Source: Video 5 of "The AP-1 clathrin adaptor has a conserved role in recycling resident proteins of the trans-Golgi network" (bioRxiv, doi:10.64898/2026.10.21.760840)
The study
The authors examine where the adaptor AP-1 sits and what it does in membrane traffic, in cultured human cells and in budding yeast (Saccharomyces cerevisiae). In this yeast the Golgi cisternae are not stacked, so they can be resolved as separate fluorescent spots.

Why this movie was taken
To characterise the traffic of Kex1, a carboxypeptidase, in living yeast by 4D confocal microscopy. Kex1 carries two copies of GFP (green). A title card reads Vrg4 (red) and Kex1 (green); Vrg4, an early Golgi protein, carries HaloTag labelled with a far-red dye and shown in red. A second part probably shows Kex1 with HaloTag-tagged Kex2, a trans-Golgi network protein, instead of Vrg4; this is inferred from the text. Frames have an upper and a lower panel of the same cells, with cell outlines in grey. The lower panel is probably an edited copy showing only selected cisternae, but this is not stated. Frame interval and scale bar length are not given in the available text.

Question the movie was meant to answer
When is Kex1 present in individual Golgi cisternae, relative to each of the other tagged Golgi proteins?

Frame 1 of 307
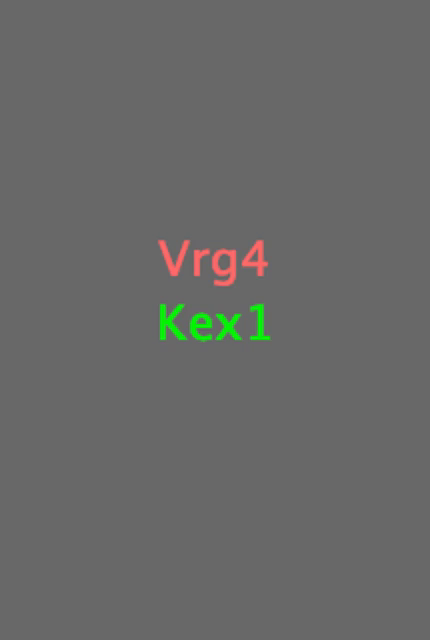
The system is the secretory pathway of budding yeast, whose Golgi cisternae are scattered singly through the cytoplasm, so each can be followed as its own spot. Earlier live imaging showed that these cisternae mature: over a few minutes, one cisterna loses early Golgi residents and gains late ones, while secretory cargo stays inside. Vrg4, which carries GDP-mannose into the lumen for glycosylation, marks the early stage and is thought to be recycled to younger cisternae by COPI vesicles. Kex1 is a membrane-anchored carboxypeptidase that trims the C-terminal basic residues left after Kex2 cuts precursors such as pro-alpha-factor, so it needs to meet cargo that Kex2 has processed. Late residents persist only if they are retrieved before the cisterna breaks up into carriers, and AP-1 with clathrin is one known retrieval route.

The experiment asks when Kex1 arrives and leaves relative to Vrg4. Kex1 arriving while Vrg4 remains would suggest delivery to a relatively young cisterna; arrival only after Vrg4 departs would suggest later delivery. Kex1 departure would fit recycling, though carriers bound for other destinations could also remove it.

This frame is only a title card naming Vrg4 and Kex1, so the state of the cells cannot yet be read.

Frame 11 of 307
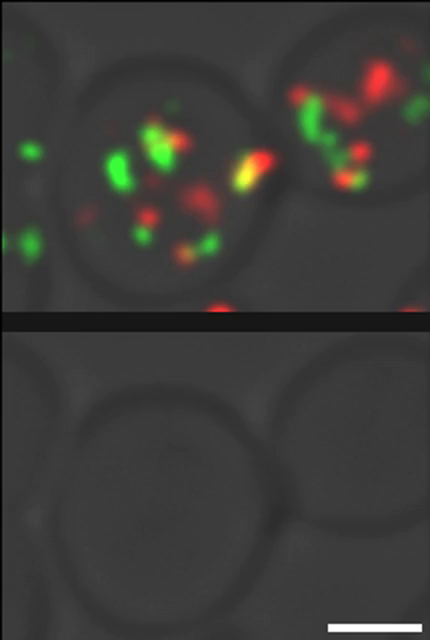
The Golgi of these yeast cells is a population of cisternae at different ages, as expected if each matures on its own schedule. In the central cell, some cisternae carry Vrg4 with little or no Kex1, probably the younger ones, while others carry Kex1 with little or no Vrg4, probably later ones that have already lost their early residents.

A few spots contain both proteins. The clearest lies near the contact with the neighbouring cell, where strong Kex1 and Vrg4 signals overlap at one end and Vrg4 alone extends from the other. This could be one cisterna in transition with its residents unevenly distributed, or a younger and an older cisterna touching, or stacked in depth if the image is a projection. A single moment cannot separate these or show whether Kex1 is arriving as Vrg4 leaves.

The lower panel shows no cisternae, which fits an edited copy whose chosen cisterna has not yet acquired label.

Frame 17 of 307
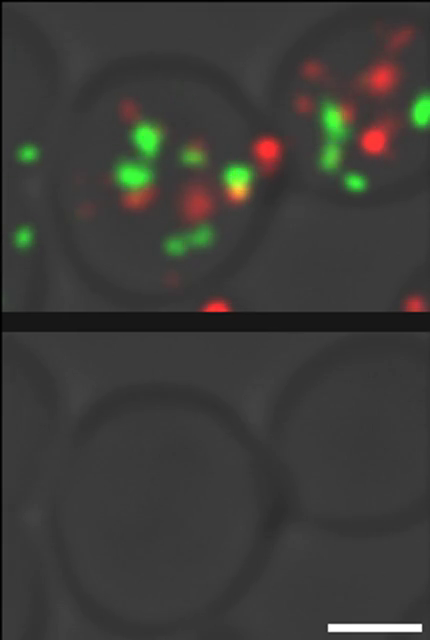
Individual cisternae are now probably maturing from a Vrg4-rich to a Kex1-rich state. The doublet near the neighbouring cell resolves into a cisterna carrying only detectable Vrg4 and another carrying both proteins. This favours two touching cisternae over one with unevenly distributed residents, although fission remains possible. In the mixed member, Vrg4 then becomes confined to one end while Kex1 stays strong at the other, as if early residents were clearing unevenly; a second, overlapping cisterna could look the same.

Two other cisternae fit this direction. A mixed spot near the cell centre shifts toward Kex1 as its Vrg4 weakens, and one of the lower pair, at first mostly Vrg4, ends with Kex1 and almost no Vrg4, though its identity is less certain because its neighbour is so close. The overlap suggests that Kex1 arrives before Vrg4 has fully left, with COPI probably removing Vrg4. The lower panel remains empty, so these are not yet the isolated examples.

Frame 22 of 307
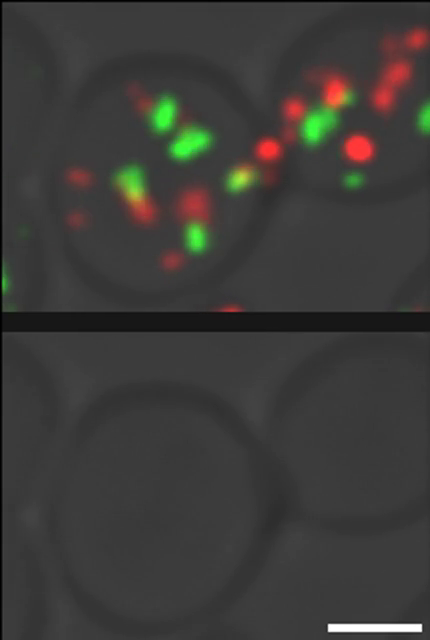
Kex1 continues to build up on some cisternae, but Vrg4 loss is less clear than I suggested. The mixed cisterna near the neighbouring cell, with Vrg4 confined to one end before, becomes uniformly mixed, then lopsided, then mixed again, and ends with Kex1 weaker and Vrg4 still present. My earlier reading of Vrg4 clearing from one end is therefore doubtful: the two labels may lie in separate domains of a tumbling cisterna, or in two touching cisternae. The pair on the far side of the cell likewise overlaps almost fully, then spreads out again.

The clearest Kex1 gain is near the cell centre, where a faint spot with a trace of Vrg4 becomes strongly Kex1-positive, probably through delivery by vesicles, although exchange with its bright neighbour cannot be excluded. Below it, two dim Kex1 spots become one compact, brighter spot, suggesting fusion or simply overlap. The Vrg4 cisterna at the cell contact shows no Kex1 arrival, so it probably remains early.

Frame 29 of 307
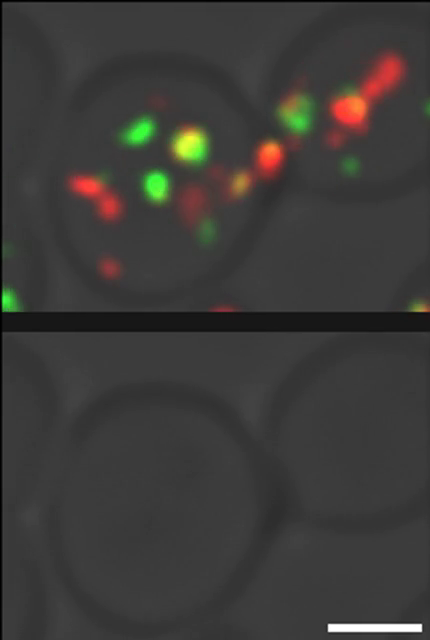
Different cisternae now show opposite ends of the Kex1 cycle. The Vrg4 cisterna beside the cell contact begins to pick up a little Kex1 at one end while its Vrg4 is still strong, and a bright Vrg4 cisterna in the neighbouring cell does much the same, which corrects my reading that the contact cisterna was simply staying early. If this is not overlap with another cisterna, Kex1 is being delivered before Vrg4 leaves, probably by vesicles recycling it from older cisternae.

In the lower part of the central cell, a Kex1 cisterna fades progressively until barely visible, as expected if Kex1 is leaving a terminal cisterna, though drift out of the imaged volume or bleaching could contribute. Near the cell's far edge, two dim Vrg4 spots draw together and brighten, probably young cisternae gaining Vrg4 or fusing.

The bright central Kex1 cisterna appears to regain Vrg4, but the signal enters from one side, so a second, mixed cisterna moving over it is likelier than reversed maturation.

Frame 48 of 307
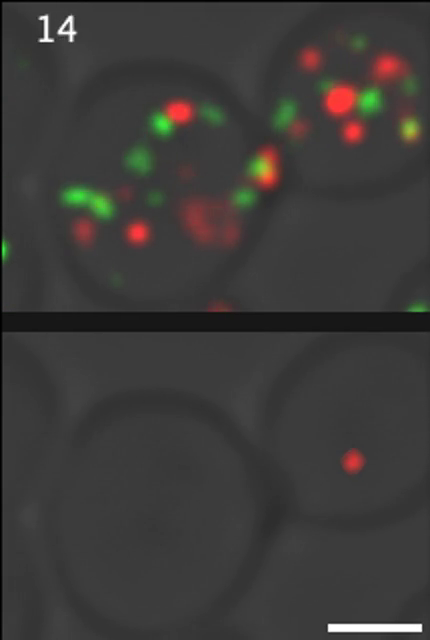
Two cisternae in the central cell now give the best evidence so far that Kex1 arrives before Vrg4 has fully left. On the far side, a Vrg4 pair first becomes mixed, one member ahead of the other, and ends strongly Kex1-positive with little Vrg4. By the clock, which advances 2 units per frame (probably seconds), this takes roughly half a minute. Near the cell contact, a small mixed cisterna loses its Vrg4 but keeps Kex1, which then dims. The central Kex1 cisterna, after its apparent Vrg4 separates to one side as expected from overlap, fades markedly, probably as carriers remove Kex1, though drift in depth remains possible.

The contact cisterna still has Kex1 and Vrg4 largely side by side, so a touching pair may explain the early Kex1 I described there.

The selected cisterna in the neighbouring cell has just appeared and is accumulating Vrg4 without detectable Kex1, as expected for a young cisterna.

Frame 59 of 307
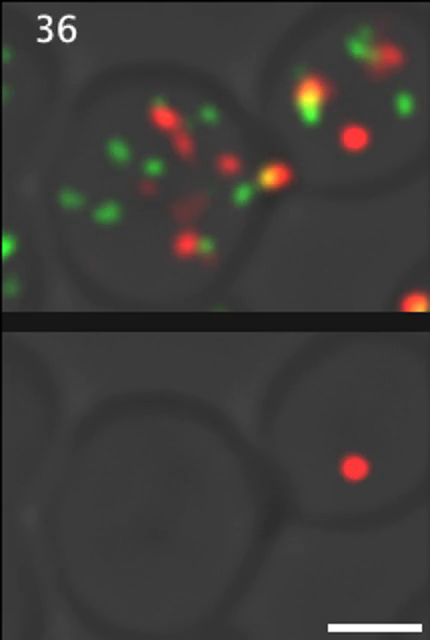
Two Vrg4-rich cisternae now gain Kex1 while still strongly Vrg4-positive, supporting delivery before early residents have left. In the neighbouring cell, the largest Vrg4 cisterna fluctuates between mostly Vrg4 and mixed, then becomes clearly mixed and ends with strong Kex1 at one end, within about 20 clock units. Recycling vesicles could supply this Kex1, although the end rich in Kex1 may be a second cisterna pressed against it.

At the cell contact, the adjoining Kex1 disappears and a mostly Vrg4 cisterna remains, favouring a touching pair earlier; Kex1 then builds up again, overlapping Vrg4, so this later rise is better evidence of arrival.

The selected cisterna keeps accumulating Vrg4 without detectable Kex1, so Kex1 does not arrive at this early stage. Its brief dimming came while it touched the large cisterna and is probably a separation artefact of editing. The far-side Kex1 pair stays free of obvious Vrg4 and dims, perhaps as Kex1 begins to leave.

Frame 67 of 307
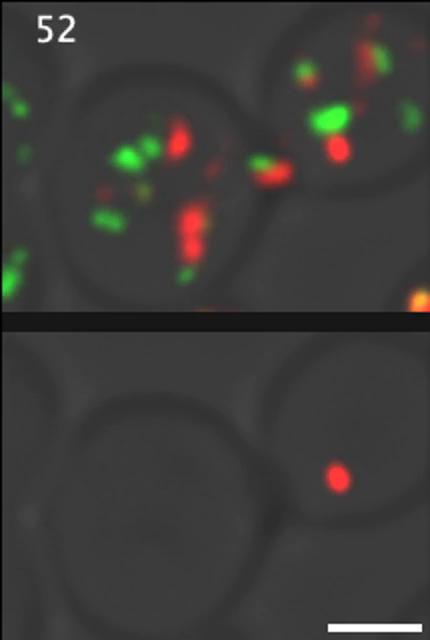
The largest cisterna in the neighbouring cell now completes its switch: Kex1 becomes strong across the body while Vrg4 is still there, then Vrg4 drops below detection, leaving an almost purely Kex1 cisterna within about 14 clock units. This supports Kex1 arriving before early residents have left. A small mixed spot beside it could have taken some Vrg4, but it is too dim to account for most of the loss, so COPI recycling is the likelier main route. In the upper central cell, a Vrg4-rich cisterna seems to follow the same course, less securely because its neighbours crowd it.

At the cell contact, Kex1 separates from Vrg4 into an adjoining spot, so the overlap I took as better evidence of arrival was probably another touching cisterna.

The selected cisterna remains Vrg4-rich without detectable Kex1, even when pressed against the converted one, so contact alone does not visibly transfer Kex1. Lower in the central cell, Vrg4 brightens into an adjacent pair, probably young cisternae, though movement in depth could contribute.

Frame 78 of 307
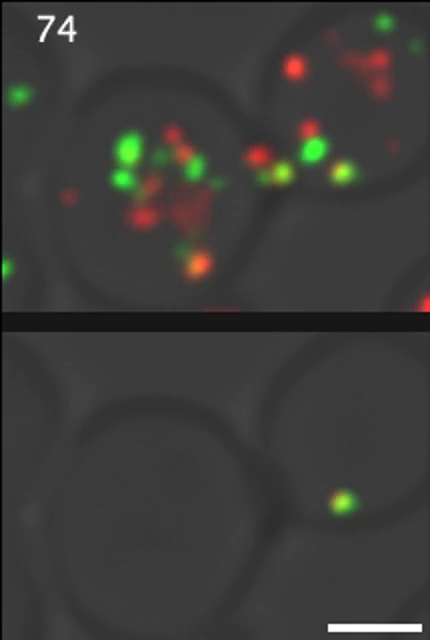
The selected cisterna in the neighbouring cell now makes its transition, giving the cleanest evidence yet that Kex1 arrives before Vrg4 has left. At 52 it is Vrg4-rich without detectable Kex1. The first weak Kex1, at 56-58, comes while it still touches the converted Kex1 cisterna and nearly vanishes at 60, so it may be overlap. From 64 to 70, however, a clear gap separates the two, and in that time Kex1 roughly triples while Vrg4 falls. The two signals are about equal at 72, and Kex1 predominates at 74 with weaker Vrg4 still present. Overlap or sustained contact cannot easily explain this main rise. Vesicles recycling Kex1 from older cisternae probably supply it while COPI removes Vrg4, although neither carrier is labelled.

At the cell contact, a Vrg4 cisterna separates from a mixed one, confirming that at least two cisternae are crowded there. In the lower central cell, the Vrg4 pair becomes one mixed spot, but an adjoining Kex1 spot overlaps it and partly reappears, so arrival is less certain there.

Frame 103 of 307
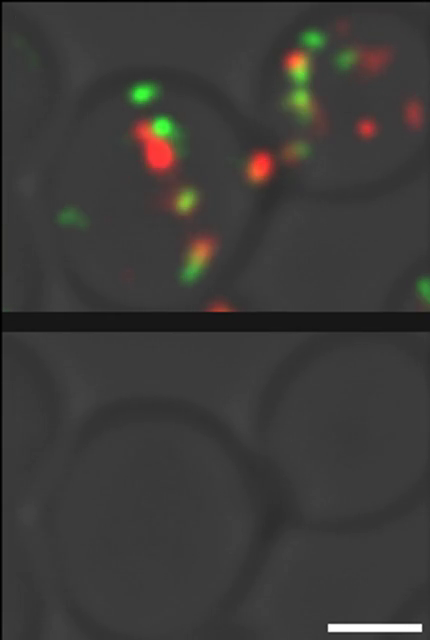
The selected cisterna now completes its cycle, ending with the loss of Kex1. Vrg4 falls below detection by 82, leaving a bright, purely Kex1 cisterna that holds through about 90, dims from 100, is faint at 116 and gone soon after. Kex1 therefore stays for roughly 55-60 clock units, mostly after Vrg4 has left. The cisterna fades almost in place while others stay bright, so bleaching is unlikely and drift in depth less so. Carriers, perhaps formed by AP-1 and clathrin, probably take Kex1 back to younger cisternae as this one breaks up, but neither its route nor its destination is visible.

The neighbour that converted earlier dims by 82 and is lost by 90, fitting the same sequence slightly ahead. At the cell contact, the mixed cisterna turns mostly Kex1 and later dims, while the Vrg4 cisterna beside it brightens with a little Kex1. In the central cell, diffuse Vrg4 structures gather into one bright body, probably by clustering or fusion of young cisternae.

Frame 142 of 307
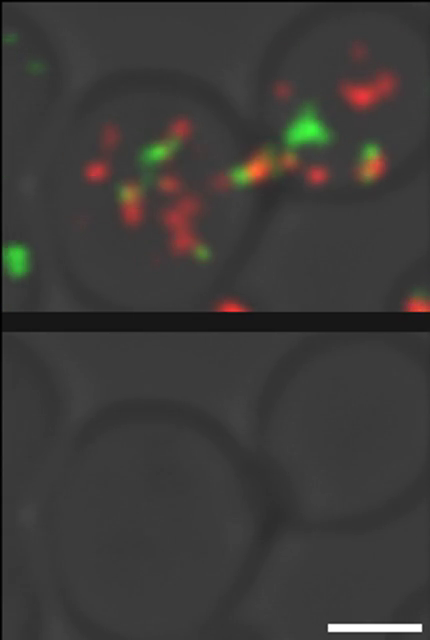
The large Vrg4-rich body in the central cell now passes through most of a maturation cycle. It starts mixed at one edge, is extensively double-labelled by frame 116, holds strong Kex1 with residual Vrg4 by 123, and is almost purely Kex1 by 129, about 40 clock units after the first overlap. The source of this Kex1 is ambiguous because older Kex1 cisternae lie against the body and disappear into it as Vrg4 falls. Total Kex1 in and around the body rises only about 1.6-fold from frames 104-108 to 124-130, although saturation of the brightest parts makes that a minimum. Fusion with these cisternae could therefore supply much of the Kex1, with vesicle delivery adding the rest.

Vrg4 spots flank the body at 135, probably as separate younger cisternae rather than reversed maturation. Kex1 there then drops by about three quarters between 132 and 140, leaving smaller, dimmer remnants by 142, as expected if carriers remove Kex1, though fragmentation or movement in depth could add to so fast a drop. Meanwhile Vrg4 spots multiply across the cell, suggesting a new set of young cisternae.

In the neighbouring cell, a mixed elongated structure becomes a bright Kex1 body. The crowded contact site stays mostly Vrg4, with Kex1 only intermittently beside it.

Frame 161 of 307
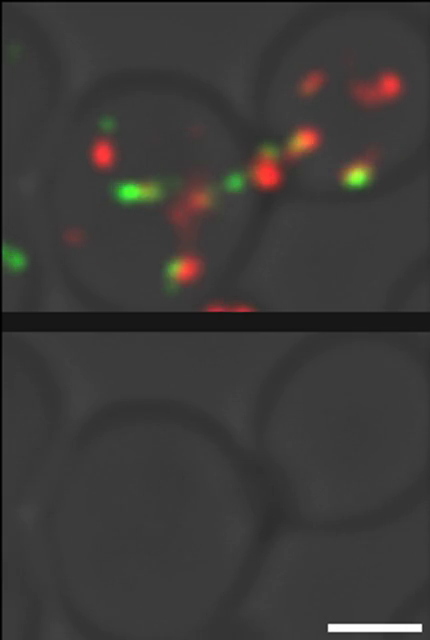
Several cisternae now lose Kex1 while another gains it, so loss and arrival overlap in time within the same cells. The remnant of the large central body compacts into a bright Kex1 spot at frame 145, then dims and is undetectable by 161. In the neighbouring cell, the big Kex1 body shrinks and fragments by about 148 and is nearly gone by 155. Departing carriers could explain both, although breakup into pieces and movement in depth may contribute.

On the far side of the central cell, a cisterna with mixed labelling at one end and Vrg4 at the other becomes extensively double-labelled by 148 and predominantly Kex1 from 155, still with Vrg4 at one end. This fits Kex1 arriving before Vrg4 has left, perhaps recycled from dying cisternae, but no transfer is visible and a touching pair remains possible. Nearby, two dim Vrg4 spots become one compact, bright, Kex1-free cisterna, probably a young one. At the contact, Kex1 again shifts beside the Vrg4 cisterna, favouring neighbours over arrival.

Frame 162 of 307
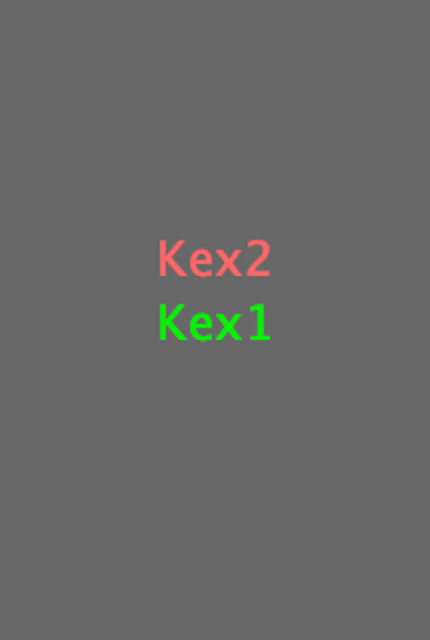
The comparison now moves from an early Golgi resident to a late one: this title card names Kex2 and Kex1, confirming the expected second part, but it shows no cells, so nothing can yet be said about Kex2.

Kex2 is the trans-Golgi endoprotease that cuts pro-alpha-factor after paired basic residues, creating the ends that Kex1 trims. Earlier work showed that Kex2 is recycled from late cisternae to younger ones with help from the clathrin adaptors AP-1 and Ent5 (PMC12458367). If Kex1 uses the same route, the two should arrive together and leave at a similar stage. Kex1 appearing well before Kex2 would suggest an additional, earlier route: Sys1 arrives before Kex2 and seems to use both an intermediate COPI route and Kex2 vesicles (PMC12458367). Kex1 leaving slightly first would not by itself prove a separate exit, because proteins on one route may compete unequally for packaging.

In the Vrg4 part, the isolated cisterna gained Kex1 before Vrg4 had gone and lost it later. That places Kex1 arrival at the early-to-late transition but could not show whether Kex2 arrives then too.

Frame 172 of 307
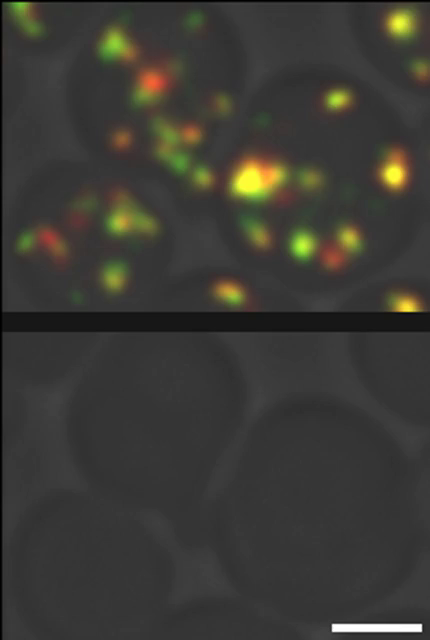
Kex1 and Kex2 share most of their brighter Golgi cisternae in these cells, so Kex1 spends much of its residence in cisternae that are already late. In the cell on the right, the large body near the neighbouring cell and the bright spot at the far side both carry strong Kex1 and Kex2. In the first part, by contrast, many cisternae held Vrg4 or Kex1 almost alone.

The overlap is not complete. In the lower part of the same cell, one compact cisterna is mostly Kex1 with some Kex2, while a nearby dimmer one is mostly Kex2 with little Kex1. The cell at upper left also contains a Kex2-rich cisterna. Such different ratios suggest that the two proteases do not arrive and leave in perfect step, but a single moment cannot show which leads. Some of the dim spots could also be endosomes, and slight side-by-side offsets may be crowding or channel misalignment.

The lower panel is empty, so no chosen cisterna has appeared yet.

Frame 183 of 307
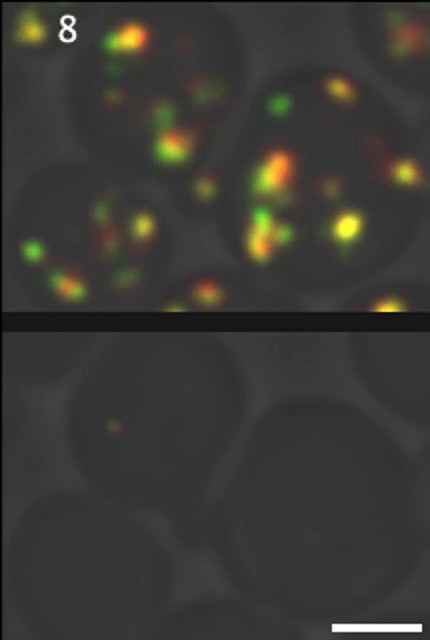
Several cisternae now shift from Kex1-rich toward Kex2-rich, the first hint that Kex1 both arrives and leaves somewhat earlier than Kex2. In the upper-left cell, a mostly Kex1 cisterna becomes balanced and then Kex2-rich, while its Kex2-rich neighbour fades almost completely, as expected for an older cisterna losing its last Kex2. In the cell at the upper right edge, a bright double-labelled cisterna loses Kex1 but keeps some Kex2. Separate recycling carriers could cause this offset, though crowding and movement in depth can also shift the ratio.

The right-hand cell is less consistent. Its compact Kex1-rich cisterna dims without becoming Kex2-rich, and a faint Kex1 spot brightens without clear Kex2. A brighter double-labelled cisterna forms as the adjacent Kex2-rich spot disappears, so fusion or overlap could explain that gain.

The selected cisterna has just appeared in the upper-left cell, at clock 4, already with faint traces of both proteases, too weak to order their arrival.

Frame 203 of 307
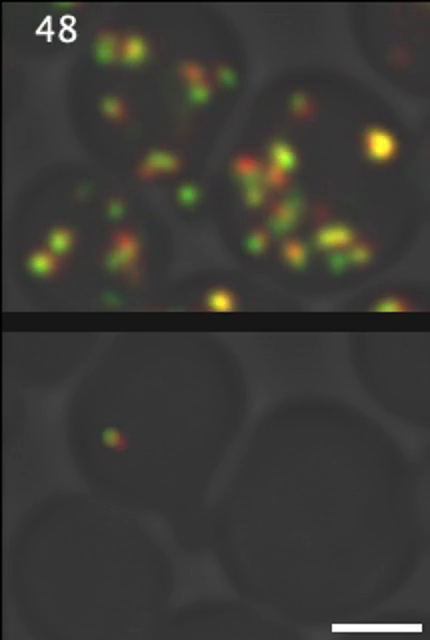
Kex1 and Kex2 now accumulate together on the selected cisterna, as expected if both reach it during the same stage of maturation. Traces of both are present at clock 8, and both are much stronger by 34-48, a slow gain compared with the rapid Kex1 rise in the Vrg4 example. The balance fluctuates from frame to frame, but Kex1 reaches half its maximum at about 20 and is strongest by about 34-36, whereas Kex2 reaches half at about 23 and keeps rising to about 46-48. The cisterna thus drifts from relatively Kex1-rich to relatively Kex2-rich, apart from a brief rebalancing at 48. This offset of a few units agrees with my earlier hint that Kex1 runs slightly ahead, though one dim, noisy cisterna cannot establish it.

Departure also slightly favours Kex1 leaving first. In the right-hand cell, the upper double-labelled cisterna becomes relatively Kex2-rich by 34 and is faint by 48, though it looks mixed again at 42. The brightest cisterna in the upper-left cell also shifts toward Kex2 by 34 as it dims. Nearly simultaneous recycling, perhaps through AP-1, would fit such a small offset.

A Kex1-rich spot in the right-hand cell fades with only brief traces of Kex2; it may be an endosome or have drifted in depth.

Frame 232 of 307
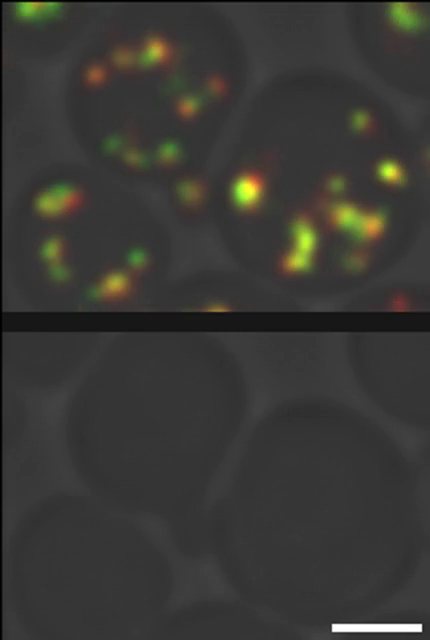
Kex1 and Kex2 leave the selected cisterna almost together, as expected if both are removed during the same late stage. At clock 48-54 it still carries both, partly side by side and with Kex2 relatively stronger; both drop sharply at 56, a small, slightly Kex2-favoured remnant is left at 58-60, and by 62 it is gone, about a minute after it appeared if the units are seconds. The clock vanishes too, probably because it times only this cisterna. Shared retrieval, perhaps through AP-1, would explain the joint loss, although neither carriers nor destination are visible.

Other cisternae hint that Kex1 leaves slightly ahead, but not all agree. In the upper-left cell, a double-labelled body brightens, then gives way to smaller, relatively Kex2-rich spots. In the lower right-hand cell, a bright mixed cisterna looks elongated and Kex2-rich at frames 220-221, then compact and balanced again at 222, before a dimmer cluster with uneven ratios replaces it by 228. Such a reversal is likelier to come from crowded cisternae overlapping than from Kex1 returning. Nearby, a Kex1-rich spot appears by 224, then holds a mixed end by 232; Kex1 arriving first is possible, but so are overlap and movement in depth. A bright double-labelled cisterna also builds up facing the neighbouring cells.

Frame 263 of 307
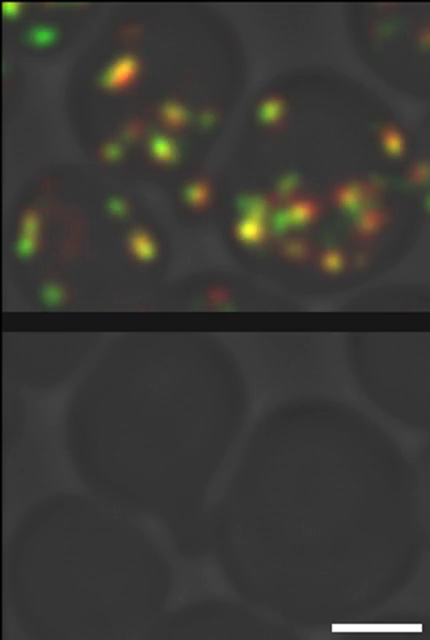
Kex1 now runs slightly ahead of Kex2 at both arrival and departure, as expected if Kex1 is delivered to, and retrieved from, maturing cisternae a little earlier. In the right-hand cell, the bright cisterna facing its neighbours loses most of its Kex1 first, is a faint, mostly Kex2 remnant by frame 242, and is gone by 247. Close by, a new faint Kex1 spot then appears, becomes compact and strongly Kex1-rich with less Kex2 by 253, and contains a nearly balanced spot by 263. Crowding leaves that last step uncertain, since a second cisterna may have joined it.

Two larger bodies in the same cell also move from Kex1-rich or balanced toward Kex2, then give way to smaller, dimmer spots, probably as they fragment and carriers form. The offset is small beside the long overlap, so mostly shared recycling, perhaps AP-1-dependent, remains plausible. The bright upper-left body only fluctuates in ratio, and no isolated cisterna is available to settle the order.

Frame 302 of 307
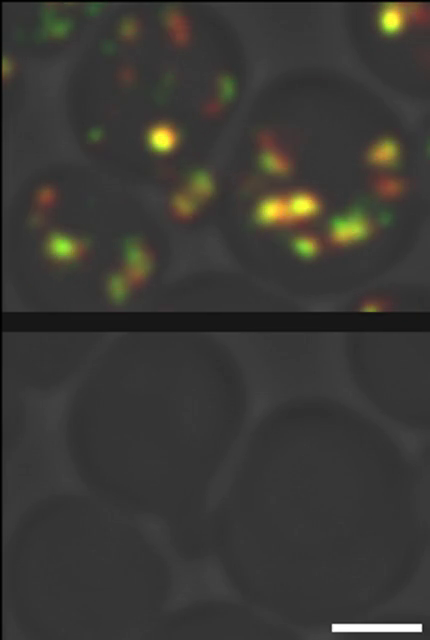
Kex1 and Kex2 still share most of their residence, with Kex1 usually slightly ahead. In the right-hand cell, a cisterna facing the neighbouring cells is relatively Kex1-rich at frames 269-276, becomes bright and nearly balanced by 283, and is largely gone by 295. The bright upper-left body, which previously only fluctuated, now turns Kex2-rich by 283-289 and fades to a faint, mostly Kex2 remnant, supporting slightly earlier Kex1 exit.

The order is not uniform. As that body fades, a nearby Kex2-rich spot becomes a compact, bright, nearly balanced cisterna by 302. It could be gaining recycled Kex1, but fusion or movement in depth is also possible. In the right-hand cell, clustered cisternae gather into one very bright double-labelled body by 289, then appear as two adjoining spots, so clustering and separation explain this at least as well as fusion and fission. Mostly shared retrieval, perhaps through AP-1, with a small timing offset remains the best fit.

